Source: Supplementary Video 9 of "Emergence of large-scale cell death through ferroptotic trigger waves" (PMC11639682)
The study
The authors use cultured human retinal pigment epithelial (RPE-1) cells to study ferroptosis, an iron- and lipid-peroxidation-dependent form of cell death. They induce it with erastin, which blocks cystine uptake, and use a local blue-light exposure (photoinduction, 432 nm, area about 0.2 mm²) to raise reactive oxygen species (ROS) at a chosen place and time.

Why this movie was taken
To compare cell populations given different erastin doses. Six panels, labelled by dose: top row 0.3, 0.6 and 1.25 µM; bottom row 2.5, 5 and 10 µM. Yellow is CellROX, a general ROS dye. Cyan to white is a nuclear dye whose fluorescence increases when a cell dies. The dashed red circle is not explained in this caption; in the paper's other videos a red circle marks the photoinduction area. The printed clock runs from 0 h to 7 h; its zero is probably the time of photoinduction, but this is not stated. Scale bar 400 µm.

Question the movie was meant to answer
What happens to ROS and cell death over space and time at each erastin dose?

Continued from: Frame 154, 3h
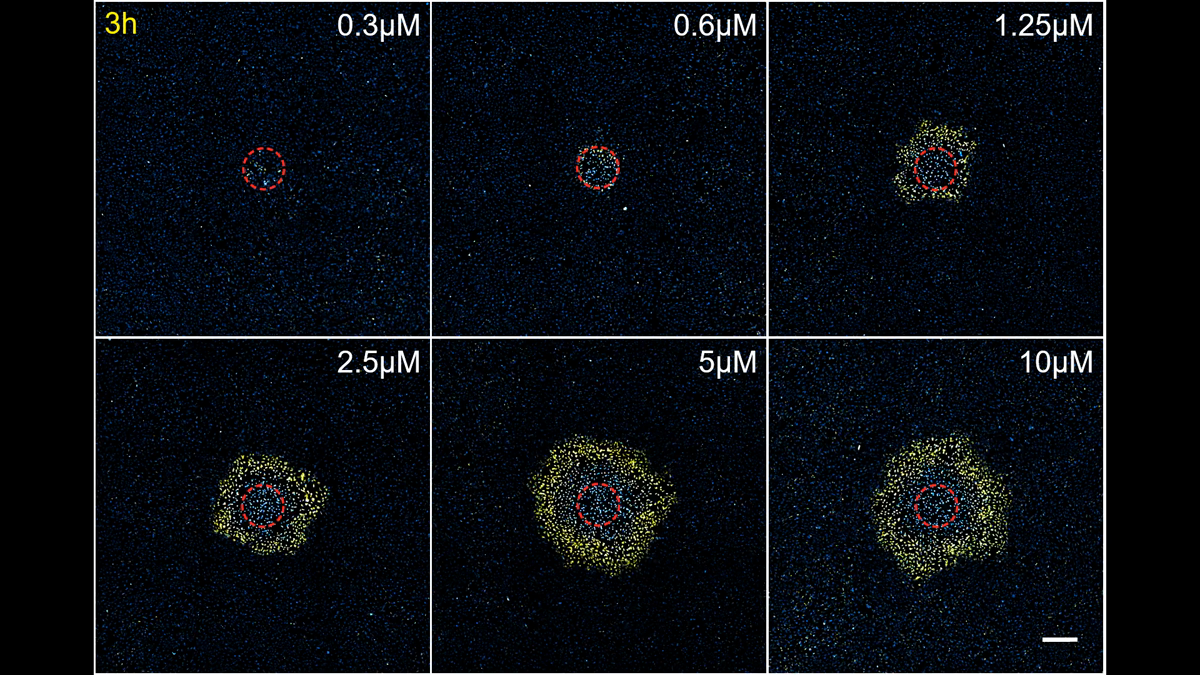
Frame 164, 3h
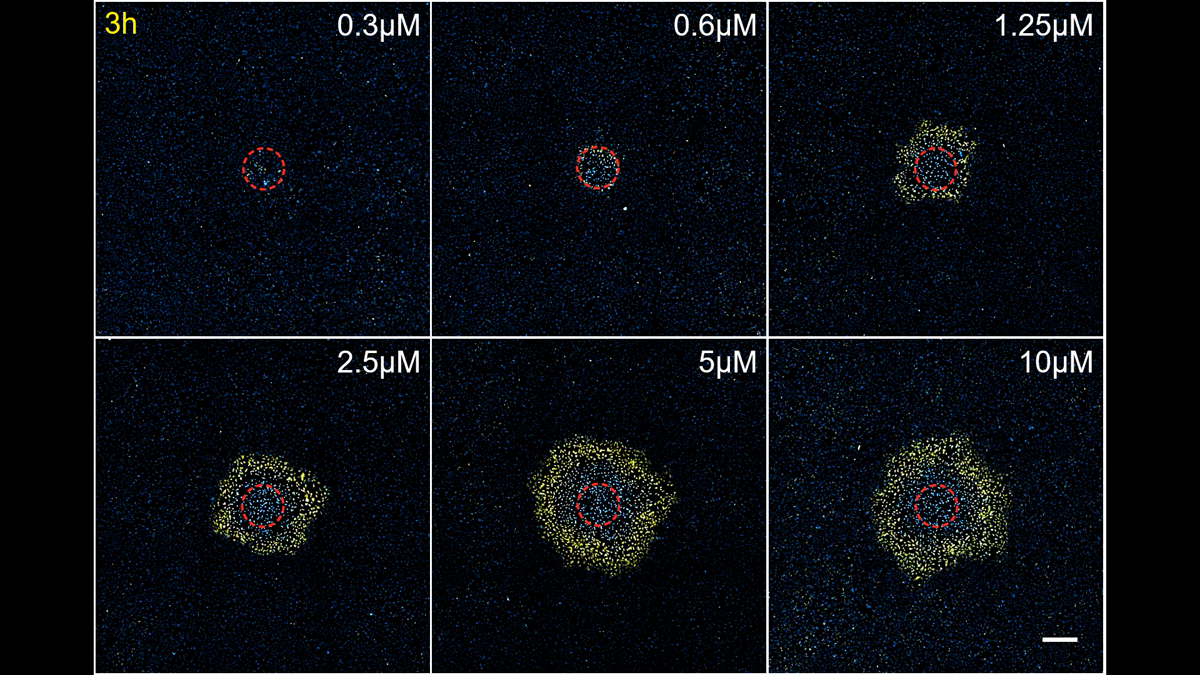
The RPE-1 sheets show no further oxidation or death at any erastin dose. The same cells make up each CellROX-positive rim, the same nuclei are bright with the death dye, and the clock still reads 3 h, so this is almost certainly one time point held on screen, not a stalled front.

The held pattern gives a rough check on how long a cell stays oxidised before dying. The CellROX rim is about 350 µm wide at 5 and 10 µM and about 250 µm at 2.5 µM. Divided by the front speeds already estimated, both give a little over an hour. If that holds, dose alters how readily oxidation is passed on more than how long a cell survives once oxidised, probably because glutathione reserve sets the trigger point and runaway peroxidation then follows its own course. The inner edge of each rim is blurred, so a modest dose effect on survival time could be missed.

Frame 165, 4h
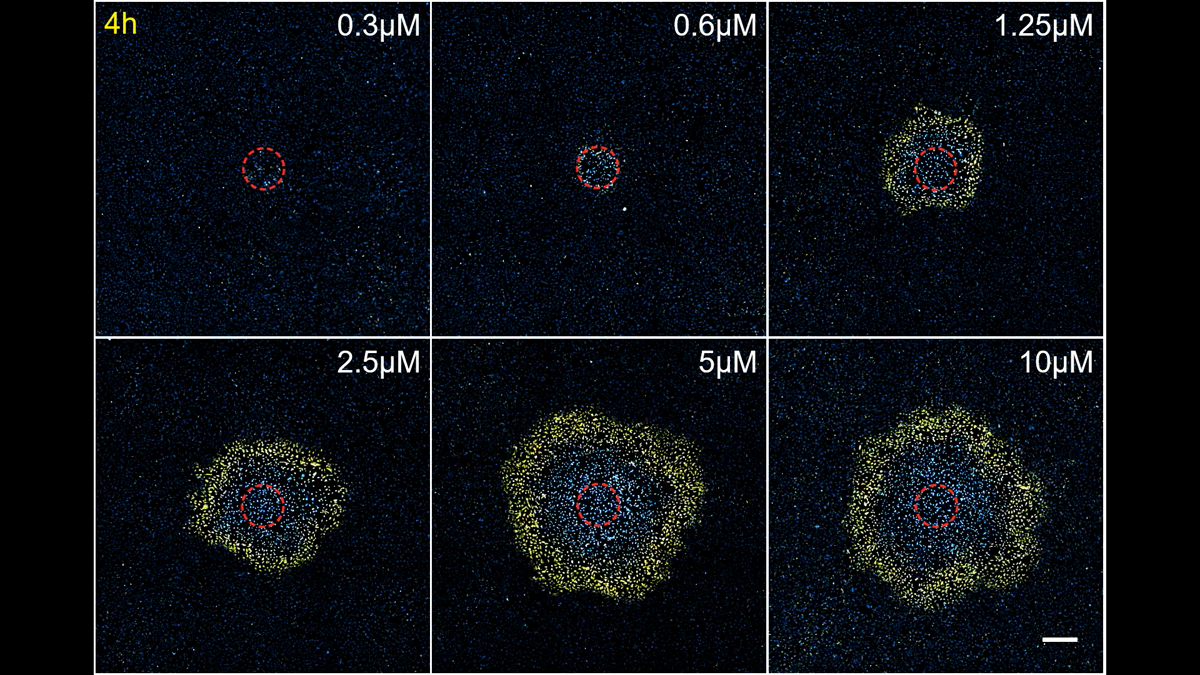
The oxidation is behaving as a trigger wave: newly oxidised RPE-1 cells appear to set off their neighbours, so the signal is renewed rather than diluted. Over this hour the CellROX front advanced about 120 µm at 1.25 µM, 200 µm at 2.5 µM and 330 µm at 5 and 10 µM. That matches the previous hour at 1.25 µM and is somewhat faster at the higher doses. Diffusion from the lit cells alone should have slowed by now, so this third interval strengthens the relay explanation.

Death follows outward: at 5 and 10 µM, a much larger core of never-lit cells has lost CellROX and brightened with the death dye, while the oxidised rim keeps roughly its earlier width. At 1.25 µM, the patchy collar has closed into a ring, so cells that lagged were probably delayed rather than resistant. At 0.3 and 0.6 µM, CellROX is fading in the lit area. The thin fringe of affected cells around the lit area at 0.6 µM is brighter, but it still ends within about 100 µm and forms no travelling rim. This places the threshold for sustained propagation between 0.6 and 1.25 µM.

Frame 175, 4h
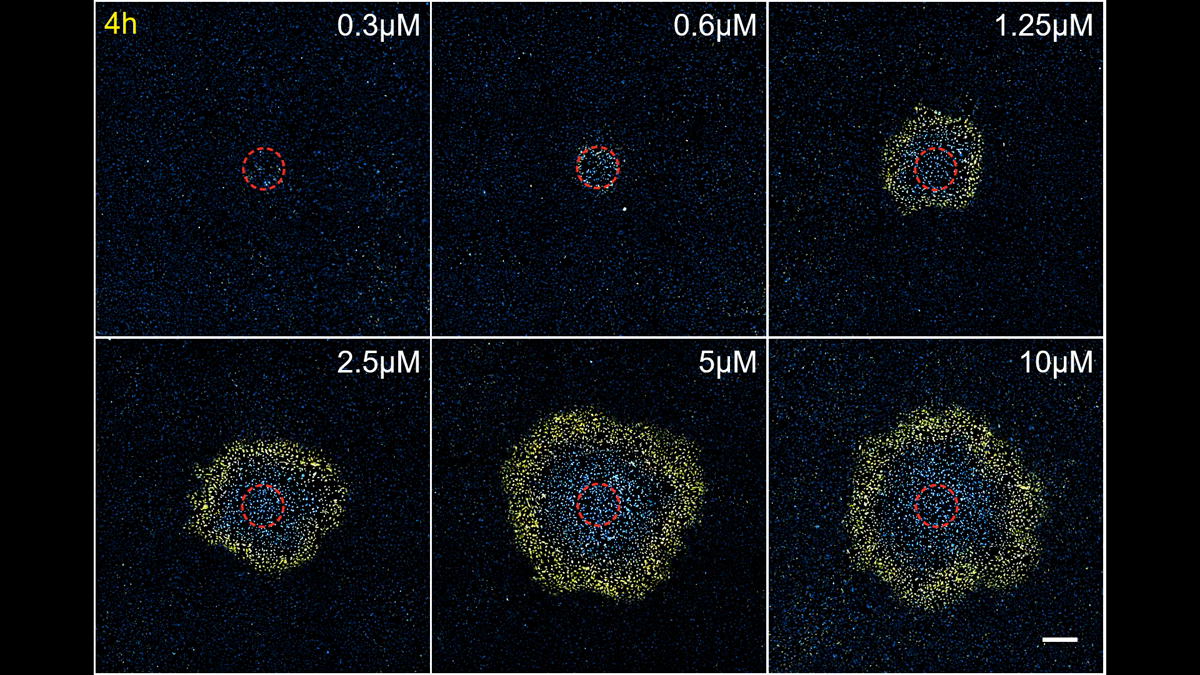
The RPE-1 sheets show no further oxidation or death at any erastin dose. The same cells make up each CellROX-positive rim, the same nuclei are bright with the death dye, and the clock still reads 4 h, so this is almost certainly one time point held on screen, not a stalled front.

The held pattern does suggest what it takes to start a wave. At 10 µM, scattered CellROX-positive cells lie far ahead of the front, yet none is surrounded by its own oxidised ring, although this sheet clearly supports propagation. A lone stressed cell is probably quenched by its many healthier neighbours, or its weaker signal falls below the trigger point, whereas the light oxidised a whole group at once. The dead core also holds no second ring of CellROX, as expected if cells that have died cannot be re-triggered, which would leave the wave only one way to go: outward.

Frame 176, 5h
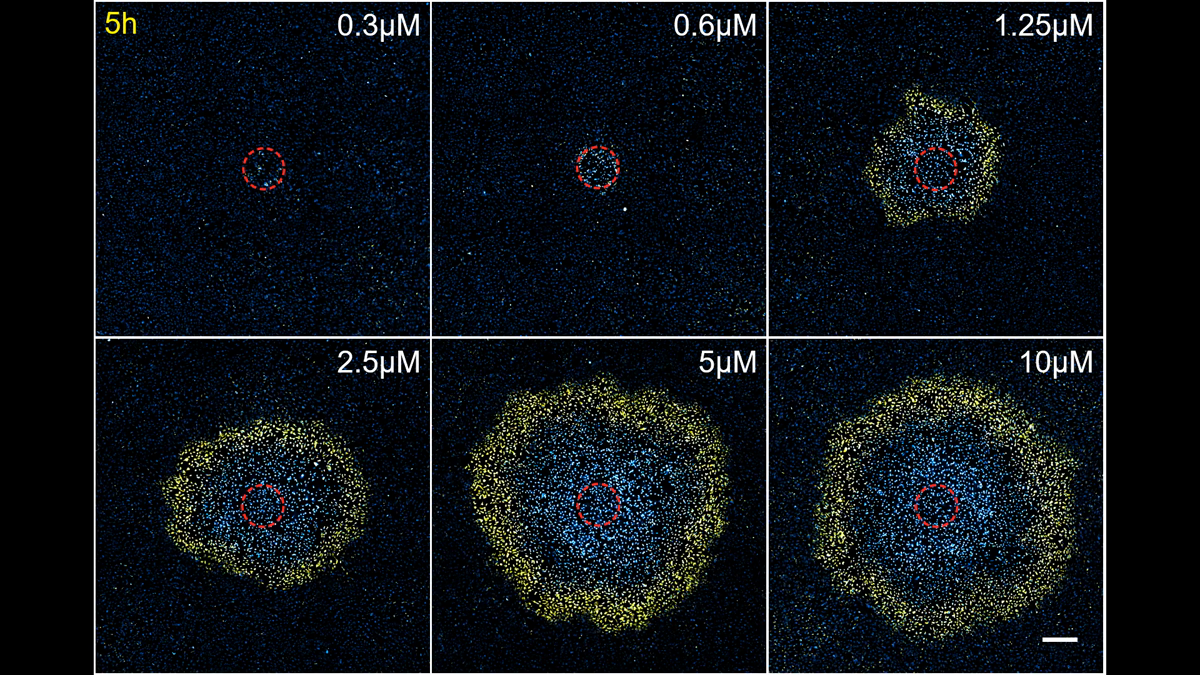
The ferroptotic wave is gaining pace rather than fading in the RPE-1 sheets. This hour the CellROX front advanced about 160 µm at 1.25 µM, 260 µm at 2.5 µM and 350 to 380 µm at 5 and 10 µM. With no slowing more than a millimetre beyond the lit area at the two highest doses, the relay is favoured over diffusion from the original cells. The nearly equal pace at 5 and 10 µM fits near-saturated cystine blockade.

Most cells that formed the CellROX rim at 4 h have now lost that signal, so the oxidised phase lasts about an hour. Just inside the new rim their nuclei are still only moderately bright, while older dead cells nearer the centre are brighter; the death dye probably accumulates gradually after membranes fail. The 5 µM front stays slightly scalloped: one notch has grown shallower, presumably as flanking cells triggered the laggards, while another has deepened.

At 0.6 µM, almost all lit cells have lost CellROX and carry bright nuclei, yet no travelling ring has formed and only the thin fringe of neighbours is affected. Dying cells are therefore not enough; their neighbours must also be primed.

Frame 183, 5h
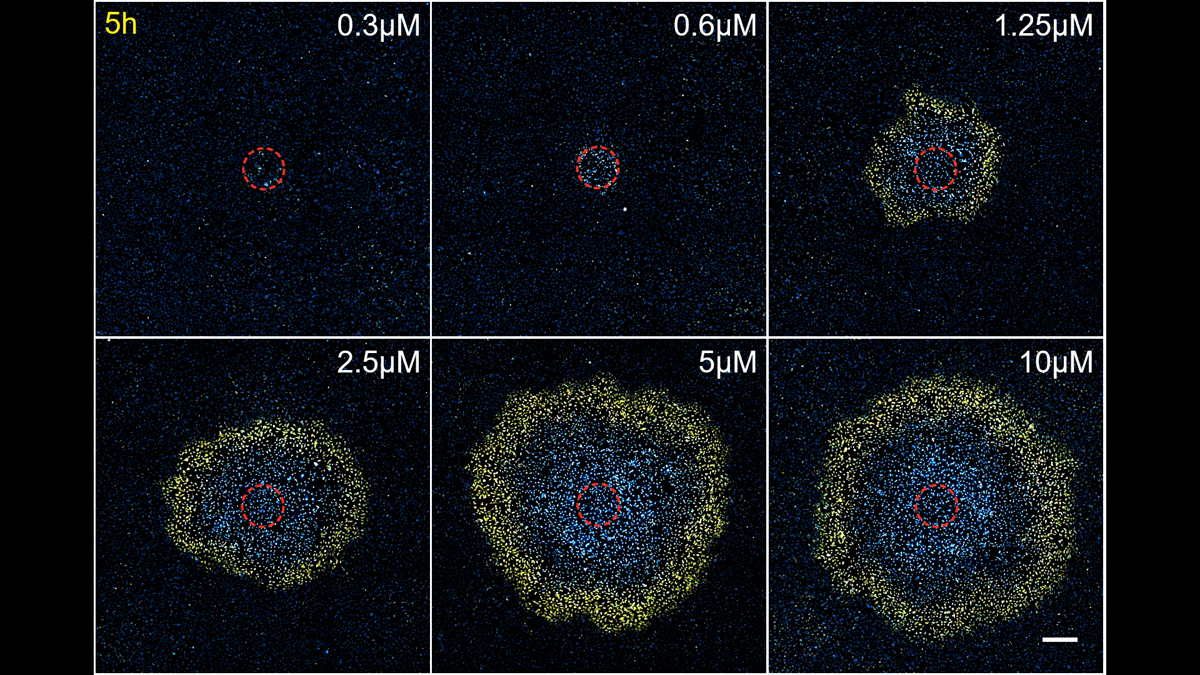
The RPE-1 sheets show no further oxidation or death at any erastin dose: the same cells form each CellROX rim, the same nuclei are bright with the death dye, and the clock still reads 5 h. This is almost certainly one time point held on screen, not a stalled front.

The held pattern does show that, for the distance covered, the wave is least even near its threshold. At 1.25 µM, the front lies about 0.95 mm from the centre of the lit area along its longest lobe but only about 0.6 mm along its shortest path, so it has run twice as far beyond the lit edge in one direction as in another. At 5 and 10 µM it lies roughly 1.25 to 1.65 mm away, a similar absolute spread but a much smaller share of the journey. When cells are barely primed, local differences in glutathione, labile iron or cell packing probably decide whether a neighbour triggers promptly. With stronger cystine blockade, nearly every cell is past that limit, so such differences matter less.

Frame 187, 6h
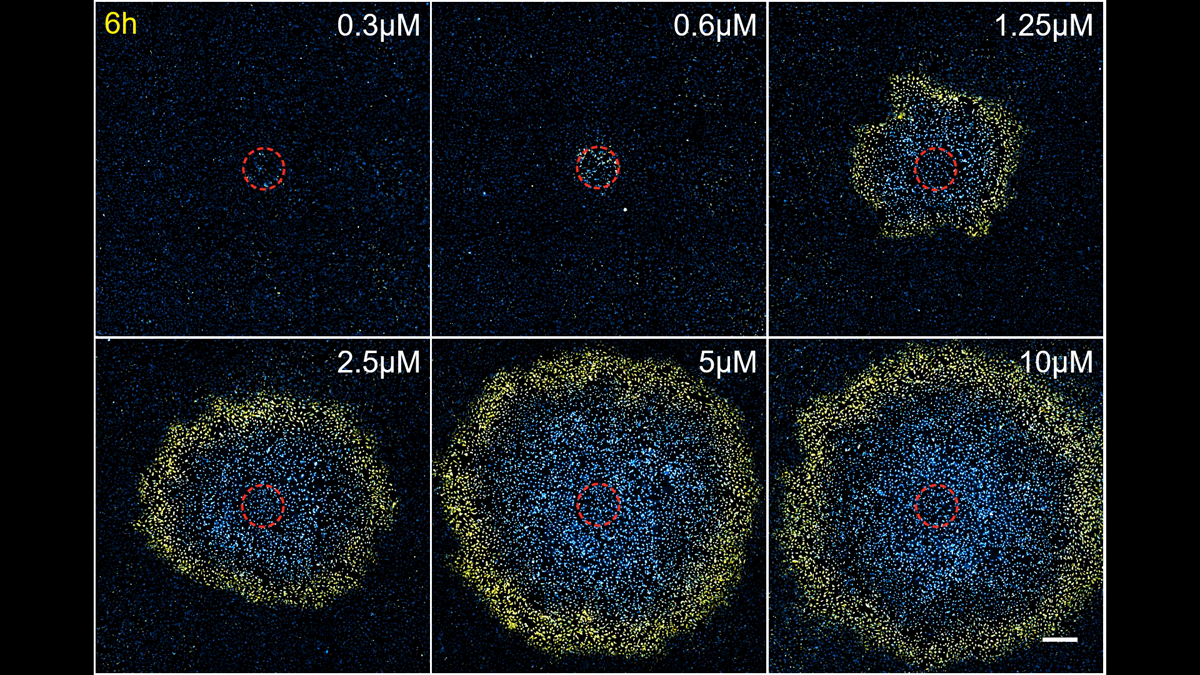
The ferroptotic wave keeps running through never-lit RPE-1 cells without losing strength. This hour the CellROX front advanced about 340 to 380 µm at 5 and 10 µM, 280 µm at 2.5 µM and, unevenly, 110 to 250 µm at 1.25 µM. The pace has crept up since 3 h at 2.5 µM and since 4 h at 1.25 µM, while at 5 and 10 µM it rose early and has now levelled off. Continuing glutathione loss under erastin could make later cells easier to trigger; alternatively, a flatter front may deliver more signal to each cell ahead.

Cells of the 5 h rim have mostly lost CellROX and joined the core, where nuclei carry the death dye. The wave leaves few gaps, so almost no cell in its path escapes. At 1.25 µM the rim remains notched, as expected near the threshold.

At 0.3 and 0.6 µM there is still no ring, so extra hours in erastin have not primed those neighbours for a wave. A few cells at the lit edge at 0.6 µM do carry CellROX, but the thin damaged fringe there has not moved outward. At 10 µM the front now reaches the image border, so its further advance there cannot be followed.

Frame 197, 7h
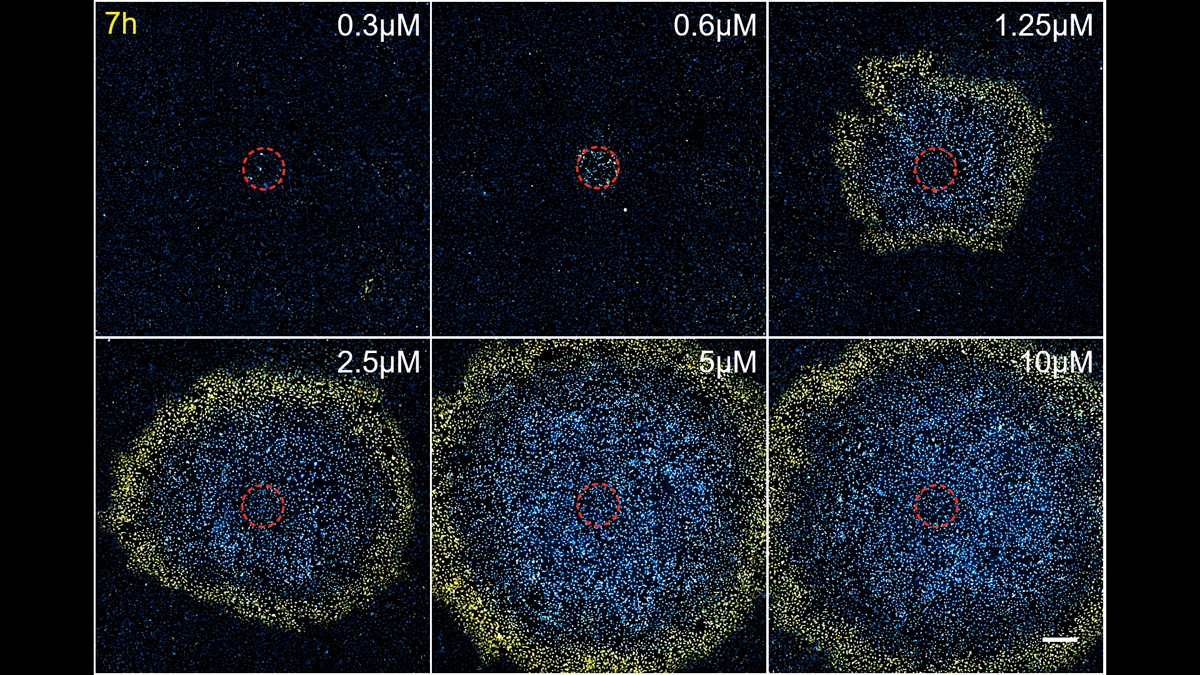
The ferroptotic wave is still self-renewing after about six hours of spread, and at 5 and 10 µM it has crossed almost the whole imaged sheet, leaving intact RPE-1 cells mainly in the corners. Where the 5 µM front can still be followed, it advanced roughly 250 to 400 µm. At 2.5 µM it moved about 230 to 350 µm, and at 1.25 µM about 180 to 270 µm, with no sign of dying out. The previous rim has again largely lost CellROX and joined the core of dye-positive nuclei.

At 1.25 µM, one lobe has swung sideways around a pocket of unoxidised cells. This fits a relay that bypasses cells slow to trigger, perhaps because they hold more glutathione or less labile iron.

The lit areas at 0.3 and 0.6 µM still start no wave. Far from the lit area at 0.3 µM, however, a small cluster of cells has become CellROX-positive. It may be a spontaneous local failure, but one time point cannot show whether it spreads or causes death.

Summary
RPE-1 cells use imported cystine to make glutathione, which GPX4 uses to detoxify lipid peroxides. Erastin blocks that import, so each sheet meets a local light-induced ROS burst with a different reserve. At 0 h no sheet has an oxidised focus or a dying patch. By 1 h most lit cells are CellROX-positive from 0.6 µM upward, but only a handful are at 0.3 µM. By 2 h never-lit neighbours become oxidised at 1.25 µM and above, while the lit cells brighten with the death dye. From 3 to 7 h this becomes an outward wave, with an oxidised rim followed about an hour later by dying cells.

At the higher doses the front does not slow over more than a millimetre, so diffusion from the lit cells alone is unlikely. Each oxidised cell probably triggers its neighbours through iron-driven peroxidation, but the movie does not identify the signal or test iron. In other work, iron chelation slows or stops such waves, and long-range spread does not require cell adhesions (reviewed in PMC13440254).

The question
ROS and death stay at the lit area at 0.3 µM and reach only a thin fringe, within about 100 µm, at 0.6 µM. From 1.25 µM upward they spread as a wave, with ROS leading. The front quickens from roughly 2 to nearly 4 µm/min at 1.25 µM and from 3 to nearly 5 at 2.5 µM. At 5 and 10 µM it rises early from just under 5 to about 6 and then levels off, with little difference between the two doses. Frames at 2, 4 and 7 h show this best.

The movie answers the question clearly for spread and partly for mechanism: there is one sheet per dose, hourly sampling and no ferroptosis-inhibitor control.

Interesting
First, the oxidised phase lasts about an hour at every dose that supports a wave, although front speed differs about twofold. Dose may set how easily a cell triggers more than how long it survives afterward. Confidence is moderate, because the rim's inner edge is blurred and a slightly shorter phase at 10 µM is possible. Single-cell tracking every few minutes would test it.

Second, the 1.25 µM front is notched and one lobe bends around unoxidised cells, whereas fronts at 5 and 10 µM are rounder for the distance they have covered. Cell differences in glutathione, labile iron or packing may matter most near threshold. The shape is clear but the cause is a guess. Imaging glutathione and iron probes before illumination could show whether they predict delayed cells.

Third, a small CellROX-positive cluster appears far from the lit area at 0.3 µM by 7 h. It could be spontaneous local failure or a staining artefact. Confidence is low. Longer imaging of replicate unlit sheets, with and without ferrostatin-1, would show whether it recurs, spreads and is ferroptotic.

